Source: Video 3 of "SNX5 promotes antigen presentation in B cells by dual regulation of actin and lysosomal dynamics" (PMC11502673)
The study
The authors use siRNA to lower SNX5, a protein that binds endocytic membranes, in the mouse IgG+ B-lymphoma line IIA1.6. They examine the cell surface, actin, lysosomes and the handling of antigen, in resting cells and in cells given soluble or immobilised antigen.

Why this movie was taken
To follow membrane ruffles in living, resting B cells with and without SNX5 silencing. Two cells are shown side by side: left, a cell given scrambled control siRNA (label siCtrl); right, a cell given siRNA against SNX5 (label siSNX5-B). Cells were electroporated with siRNA and cultured for 16 h before functional analysis. Imaging is differential interference contrast (DIC, grey) with a 100x oil lens at 37°C; there is no fluorescent marker. Images were taken every 5 s; the printed clock runs from 0 to 300 s (61 frames). Scale bar 10 µm. Cell outlines from such images were used to measure circularity.

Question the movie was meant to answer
Does silencing SNX5 affect the outline and surface ruffling of resting B cells over time, and if so, how?

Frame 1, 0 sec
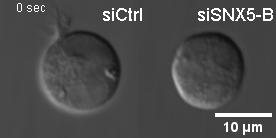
These are resting mouse B-lymphoma cells. In B cells generally, the cortical actin mesh under the plasma membrane keeps the cell rounded under tension, while local branched-actin assembly pushes out ruffles and myosin and membrane tension pull them back. Ruffles that fold over can enclose fluid as macropinosomes, so surface shape and membrane uptake are coupled. SNX5 sits at that junction: its PX and BAR domains bind and curve endocytic membranes, it helps sort cargo from endosomes, and in HEK293 cells it gathers at ruffling edges after EGF and raises macropinosome formation when overexpressed (PMC2576169, PMC2966440). The experiment asks whether lowering it changes the ruffling B cells do without antigen.

At the start, both cells have round bodies, the control nearly 15 µm across including its halo and the silenced cell about 13 µm. The control cell carries one focused protrusion, a tall thin stalk or fold edge with fainter, curled membrane beside it, probably an actin-supported ruffle, while the rest of its margin is smooth. Its sharp relief near the opposite edge could be a surface fold or a vesicle; DIC cannot separate them. The SNX5-silenced cell has no comparable projection, only a small notch in its margin with a fold-like feature just inside, perhaps a shallow ruffle, an indentation or an organelle edge. One instant cannot show whether silencing matters; ruffles come and go, and each condition is one cell.

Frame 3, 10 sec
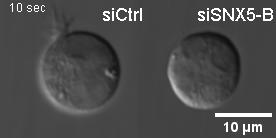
Both cells are remodelling their surface only locally, while the cortex keeps the bodies round. In the control cell, the protrusion stays rooted in the same sector but changes form: the single dominant stalk gives way within 10 s to a tuft of fine, splayed spikes. A sheet folding so that its edges and ribs come into view, or thin actin-bundle spikes within a ruffle, could both look like this, so the actin there is probably turning over rather than the ruffle withdrawing. The sharp relief near the opposite edge holds its place, so it is not a fast-moving ruffle.

In the SNX5-silenced cell, the shallow notch sharpens into a step in the margin, and a small bead-like body with its own light-and-dark relief is now visible at that step. The change may therefore be a dense granule or small fold coming into focus as much as the cortex bending, and no long protrusion emerges. The whole cell also shifts by about 0.7 µm, both edges together, which suggests loose attachment or drift rather than extension. An arc inside becomes clearer, possibly the nuclear edge or a surface fold; a small focus or cell rotation could explain it.

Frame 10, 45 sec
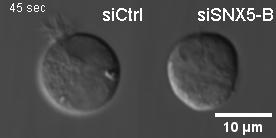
The two cells now remodel their surfaces differently. The control cell keeps feeding one long-lived ruffle: over 35 s its tuft stays in the same sector while the fine spikes rearrange and fan out to one side, and the rest of the margin stays round. The ruffle's texture moves steadily in toward the cell body, at about 0.03 µm/s, without the ruffle disappearing. That fits actin being added at the outer edge and flowing back toward the root; T-cell synapses show retrograde actin flow at a similar speed, about 36 nm/s in the lamella (PMC4956410). A folding sheet sliding inward could contribute.

The SNX5-silenced cell is not inert. The bead at its marginal step is sharp at 15–25 s, then blurs at 30 s as the step smooths out. A similar spot returns by 35–40 s, nearer the adjoining lower margin, so it is probably the same body sliding along the edge; the fold-like mark inside stays put better. From about 35 s a small corner forms on the opposite flank, and by 45 s the margin above it has flattened, making the cell slightly less round. Streaks appear inside, leading toward the corner. The cortex is probably buckling or contracting there; rotation bringing an existing fold into profile is also possible.

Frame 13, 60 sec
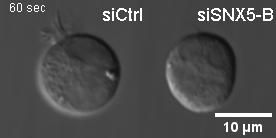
The control cell keeps its ruffle going by dividing it. Over 15 s the crowded tuft separates into two groups whose roots lie about 2 µm apart along the margin: a longer, more upright pair of spikes and a shorter, splayed cluster. The actin-supported ribs are probably bundling or being replaced, or a folded sheet is opening so that its edges separate. The ribs keep drifting inward as before, and the rest of the margin stays round.

In the SNX5-silenced cell, the small corner does not grow into a ruffle. It softens by 50–55 s, its remaining bend lies lower along the margin, and the streaks leading to it fade, so the deformation was brief or the cell has turned slightly; that flank is still somewhat flattened. On the opposite flank, the bead seen earlier at the step, or one like it, is distinct again by 55 s and remains at 60 s, now lower along the margin, while the fold-like mark persists above it. It may be a low membrane fold or a vesicle under the membrane; it has not newly formed here. The cortex thus remains active, with only shallow deformations so far; one cell cannot tie this to SNX5 loss.

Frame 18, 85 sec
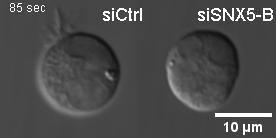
The control cell keeps its ruffle and again remodels it in place. The longer pair of spikes merges into one upright spike by about 75 s, while the splayed group fades into a faint fan at the same base. Actin ribs may be bundling or turning over, or a folded sheet may be swinging edge-on. The rest of the margin stays round.

The SNX5-silenced cell deforms more broadly, still without a long projection. From about 75 s its lower flank straightens, and by 85 s it meets the bulging upper flank at a blunt corner. The cortex may be contracting or bending unevenly there, though rotation could contribute. On the other flank the bead blurs at 70–75 s, then returns by 80–85 s as a distinct round body just inside the margin, so it probably moved through focus. Its shading matches the cell's own relief, which favours a dense granule or raised fold over a fluid-filled macropinosome; uptake is not shown.

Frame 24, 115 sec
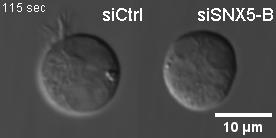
The control cell keeps the same ruffle site active and opens it out again. One upright spike dominates until about 105 s, then fine, splayed spikes reappear beside it, and by 115 s they form a fan again. This return from the same base shows that the earlier fading was not loss of the ruffle. Renewed actin ribs or a folded sheet swinging back into view would both fit, while the rounded cortex elsewhere barely changes.

The SNX5-silenced cell still deforms its cortex without extending a comparable ruffle. Its blunt corner sharpens into a small step around 95 s, and the flank below stays straightened, with a dark crease along it by 115 s, probably a shallow fold or local contraction. The bead stays just inside the opposite margin as the cell shifts by about 0.5 µm, and a second small spot lies beside it at 115 s; neither visibly forms by engulfment. Curved boundaries inside, clearest at 90–110 s, could be nuclear lobes, a large vacuole or surface folds.

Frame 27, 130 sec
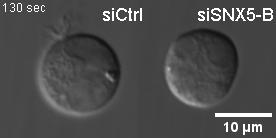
The control cell draws its two groups of ribs back onto one root. The upright spike and fan stand on separate roots until about 120 s; by 125 s these join in a splayed, forked tuft, and by 130 s the projections look shorter, curled and fainter. The ruffle texture still flows inward at about 0.04 µm/s, so the ribs are probably being carried into the root faster than fresh actin extends their tips, or the edge is folding back; tilting out of focus could also shorten it. The rest of the cortex stays round.

The SNX5-silenced cell stays asymmetric, with its lower flank straight beneath the bulging upper flank, but it extends no ruffle. The crease along that flank fades by 130 s while the straightening persists, so the crease and the cell's shape are partly separable. The bead moves roughly 0.8 µm down the opposite margin relative to the cell, and its smaller neighbour disappears. The fold-like mark inside turns about the cell centre by a similar angle, 7–8°, which favours a slight rotation of the cell over transport of the bead alone; uptake is not shown. A smooth inner arc, clearest from 125 s, looks more like a nuclear or large-organelle boundary than a transient surface fold.

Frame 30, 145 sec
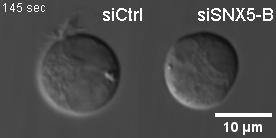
The control cell rebuilds its ruffle instead of withdrawing it. The shortened, curled tuft at 130–135 s becomes a clearer stalk by 140 s, and by 145 s the stalk is longer, leans to one side and carries a fan of fine ribs on that side. The partial retraction suggested at 130 s was therefore brief, or the ruffle had only tilted. Fresh actin assembly or an unfolding sheet would fit, since both start from the same root, and the ruffle's texture continues to move inward while its outer parts are renewed. The rest of the cortex stays round.

The SNX5-silenced cell keeps changing shape without a ruffle. A slight kink on its lower margin at 135 s smooths by 140 s. The whole cell shifts by about 0.4 µm, and its upper margin follows by slightly more and flattens toward the bead side. The opposite lower flank stays straight, with a crease reappearing by 145 s. Uneven cortical tension or slow rotation could cause this. The bead keeps its distance from the margin, and no engulfment is visible. The smooth inner arc persists and a second curved boundary clears beside it, perhaps another nuclear lobe or large organelle.

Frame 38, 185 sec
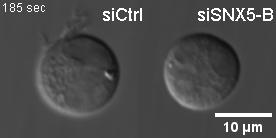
The control cell now ruffles from two separate roots. The stalk and fan lean over from the main root until about 160 s, with their texture flowing inward at about 0.04 µm/s. A side spike then stands out at 165–170 s, and by 180–185 s it rises separately, about 3.5 µm along the margin, while the main tuft loses its sharp stalk and becomes a diffuse, crumpled fringe. Low ribs stood along this same edge of the sector at about 75–120 s, so this stretch has probably been reactivated rather than newly recruited. Actin assembly may be restarting there, or one folded sheet may be unfurling so that its far edge appears as the spike.

The SNX5-silenced cell still extends no ruffle, but its long-lived flattening proves reversible: the lower flank rounds out from about 165 s, and by 180–185 s the upper flank above it is flatter instead. Shifting cortical tension or slow rotation would fit. The bead stays near the margin, with a dark cleft beside it clearer by 185 s. This cleft lies where the fold-like mark has been since the start, so it is probably a lasting organelle edge; no engulfment is visible.

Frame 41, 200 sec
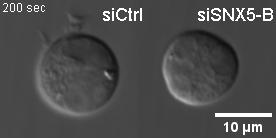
The control cell keeps both ruffle sites active while its main root moves along the margin. The side spike lengthens to about 3 µm, as if its actin support is still growing or more of the fold is swinging into view. The main fringe loses its slanting link to the old root by 195 s and gathers into a short stack of ribs over the next stretch of cortex, farther from the side spike, so the two sites now stand about 5 µm apart. A faint gap separates the ribs from the margin, but the connecting sheet is probably only thin or out of focus, so this does not show shedding. The ribs still flow inward at about 0.04 µm/s. The rest of the cortex stays round.

The SNX5-silenced cell becomes more angular without extending a ruffle. Its upper flank flattens further, dipping slightly inward at 195 s, and by 200 s its opposite lower margin also straightens, with a blunt corner above. Uneven cortical contraction would fit. The whole cell shifts about 0.6 µm, while relative to it the bead moves about 1 µm and the neighbouring cleft about 0.5 µm farther up the margin. Their shared direction favours slight rotation, perhaps with some sliding of the bead. The bead dims beside a sharper dark spot, probably from focus; uptake is not shown.

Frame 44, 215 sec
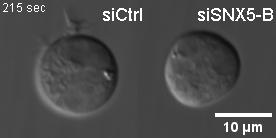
The control cell concentrates its ruffling at the displaced main site. The side spike shortens and fades from 205 s and is nearly gone by 215 s, while the main fringe draws out into a slender, slanting spike about 2.5 µm long on a branched base that again meets the margin, roughly 4 µm from where the ruffle stood at the start. This visible link supports the view that the ruffle had not been shed. Actin support may be disassembling at one site and building at the other, but a single folded sheet swinging across, or the side spike leaving focus, would also fit. The crossbar of the branched base moves inward by about 0.9 µm in 15 s while the spike still rises from it, consistent with tip growth over inward flow.

The SNX5-silenced cell moves its flattening around the cortex without extending a ruffle. The upper flank rounds out again as the lower flank beneath it straightens, much as it did before 165 s, and the angled opposite lower margin softens. Changing cortical tension or slight rotation could do this. The bead sharpens again by 205 s, confirming that its dimming was probably focus, then travels with the cell as it shifts about 0.4 µm; no engulfment is visible.

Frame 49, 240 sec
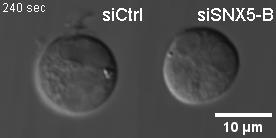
The control cell's ruffle sweeps over its base while its lower parts keep sinking toward the cell. The slender spike that leaned toward the side site stands upright and slightly longer at 220 s, blurs at 225 s, then gives way to a fold leaning the opposite way from 230 s, which arches over, fainter, by 240 s. A flexible fold tilting across would fit, but the upright spike and the arch rise from opposite ends of a crossbar about 2 µm wide, so one rib fading as its neighbour extends is also possible. The crossbar itself moves inward by about 0.9 µm in 25 s, a steady flow of roughly 0.035 µm/s that suggests actin turnover continues throughout. A faint remnant persists at the side site, so that site is not fully quiet. The rest of the cortex stays round.

The SNX5-silenced cell becomes rounder again without extending a ruffle. Its straight lower flank bows out by 225–230 s while the upper flank flattens slightly, then the outline evens out by 240 s, again consistent with redistributed cortical tension or slow rotation. The cell shifts about 0.5 µm, while the bead moves closer to the margin and the neighbouring cleft fades. A smooth rounded boundary about 4 µm across clears beside them, possibly a nuclear lobe or vacuole; its formation is not shown.

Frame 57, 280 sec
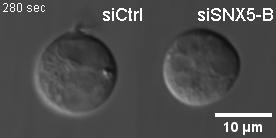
The control cell draws its ruffle in toward the body. The arched fringe sinks into a low, wide fan by 255–260 s, continuing the inward flow at about 0.03 µm/s with no new long rib replacing it. From 255 s a thin web of membrane fills the angle beneath it, and by 265–280 s this stands about 1 µm above the margin and meets a short, bent stalk reaching only about 2 µm, compared with nearly 4 µm at 240 s. The old margin line remains visible inside the web, so this is probably the ruffle's own sheet settling against the cell, or cortex drawn out at its root. Assembly at the tip has probably slowed while flow, membrane tension or myosin brings the ruffle back, though the fold may also be swinging into focus at its root. The side spike shortens after 255 s and is gone by 275 s. Folding down could precede macropinosome closure, but no enclosed vesicle is visible.

The SNX5-silenced cell again shifts its flattening without extending a ruffle: the upper flank straightens by 260–265 s, then rounds while the lower flank straightens below a blunt corner. By 275 s the bead loses its dark core and a small spot, visible near the upper margin since 245 s, vanishes as the cell shifts slightly, favouring rotation or focus over uptake. The 4 µm rounded boundary persists, suggesting a stable organelle.

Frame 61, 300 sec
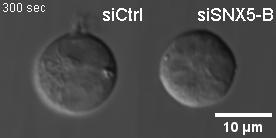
The control cell re-extends its ruffle from the same base, so the drawing-in seen by 280 s was not a final withdrawal. The bent stalk stays low through 285 s, straightens from 290 s, and by 300 s is a splayed tuft of ribs reaching nearly 4 µm again, while the web of membrane at its root settles only partly. The inward drift of the ruffle slows to about half its earlier rate as it lengthens. Renewed branched-actin assembly could push it out, or a folded sheet may be swinging upright into focus.

The SNX5-silenced cell shifts about 0.6 µm and becomes more angular by 295–300 s, with both upper and lower flanks straightened around a small corner. A curved inner boundary sharpens toward that lower flank, either an organelle edge or a surface fold. The bead regains its dark core, supporting focus or rotation over uptake.

Over 300 s, the control cell sustains a remodelling ruffle, whereas the silenced cell shows only shallow, reversible deformations. This would fit SNX5 supporting ruffling, but one cell per condition cannot establish it.

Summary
In B cells generally, cortical actin keeps the cell round while local branched-actin assembly pushes out ruffles, which tension or folding draws back. The control cell keeps one sector of its surface ruffling for 300 s while the rest stays round. A stalk at 0 s splits by 60 s into spike groups rooted about 2 µm apart, which rejoin by 130 s and become a leaning stalk with a fan by 145 s. Two sites are active at 180–200 s, their spacing growing from about 3.5 to 5 µm as the main root moves; the side site then fades. The main ruffle sweeps over by 240 s, draws in by 280 s and reaches nearly 4 µm again at 300 s. Throughout, its texture moves toward the cell body at about 0.03 µm/s while the ruffle persists, so it is probably renewed at its outer edge as actin flows inward.

The SNX5-silenced cell extends no comparable ruffle. Its flanks flatten, bend and round again, notably at 85–145, 165–185, 200–240 and 260–300 s. Actin turnover, contraction and cell rotation are inferred, not imaged.

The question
The movie answers partly. The control cell carries a ruffle throughout (0, 60, 145, 215 and 300 s), changing form within seconds. The silenced cell never shows a long projection, only shallow, reversible bends, clear at 145, 215 and 300 s. This fits SNX5 loss reducing ruffling and giving an outline with fewer projections. The silenced cell's body is not steadier or rounder, however: away from the ruffle sector, the control outline varies by only about 0.03 µm around its own mean shape, against about 0.15 µm in the silenced cell. The silenced cell's circularity would therefore probably exceed the control's only if the ruffle is included in the outline. One cell per condition, one focal plane and no view of SNX5 level or actin cannot establish cause or separate fewer ruffles from ruffles out of focus. The study's other movies show how much single cells differ: a cell with SNX5-GFP ruffles repeatedly, whereas a GFP-only cell, not silenced, shows at most small bumps in 20 one-minute frames, although thin sheets would be dim there.

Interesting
1. The control ruffle flows inward yet lasts. Features move toward the root in nearly every 5 s step, at a speed close to retrograde actin flow in T-cell synapses (about 36 nm/s in the lamella, PMC4956410) and within the range for fibroblast-type lamellipodia (0.5–7 µm/min, PMC2535565). Actin treadmilling is the likely cause; a membrane fold sliding down could look similar. The motion is clear, the mechanism inferred. Labelled F-actin and membrane, with Arp2/3 and myosin inhibition, would test it, and would show whether SNX5 loss stops assembly or only shortens ruffles.

2. The ruffle's root shifts about 4 µm along the margin, mostly between 185 and 205 s, when the old root fades as neighbouring membrane takes over. This could mean a travelling zone of actin assembly or one sheet unfolding sideways. The shift is clear; volumetric imaging would separate these.

3. The silenced cell's flattening alternates between flanks, and its bead slides about 3 µm down the margin by 130 s and over 2 µm back by 205 s, with a neighbouring organelle edge turning the same way but less. The cell is probably rocking or rotating with some slip at its surface, while the control, which drifts less (0.8 against 2 µm net), may be better anchored. Cortical tension could also be shifting. I have low confidence that SNX5 matters here. Surface beads with nuclear, lysosome and myosin labels, across many cells with SNX5 rescue, would separate rotation, transport and contraction.

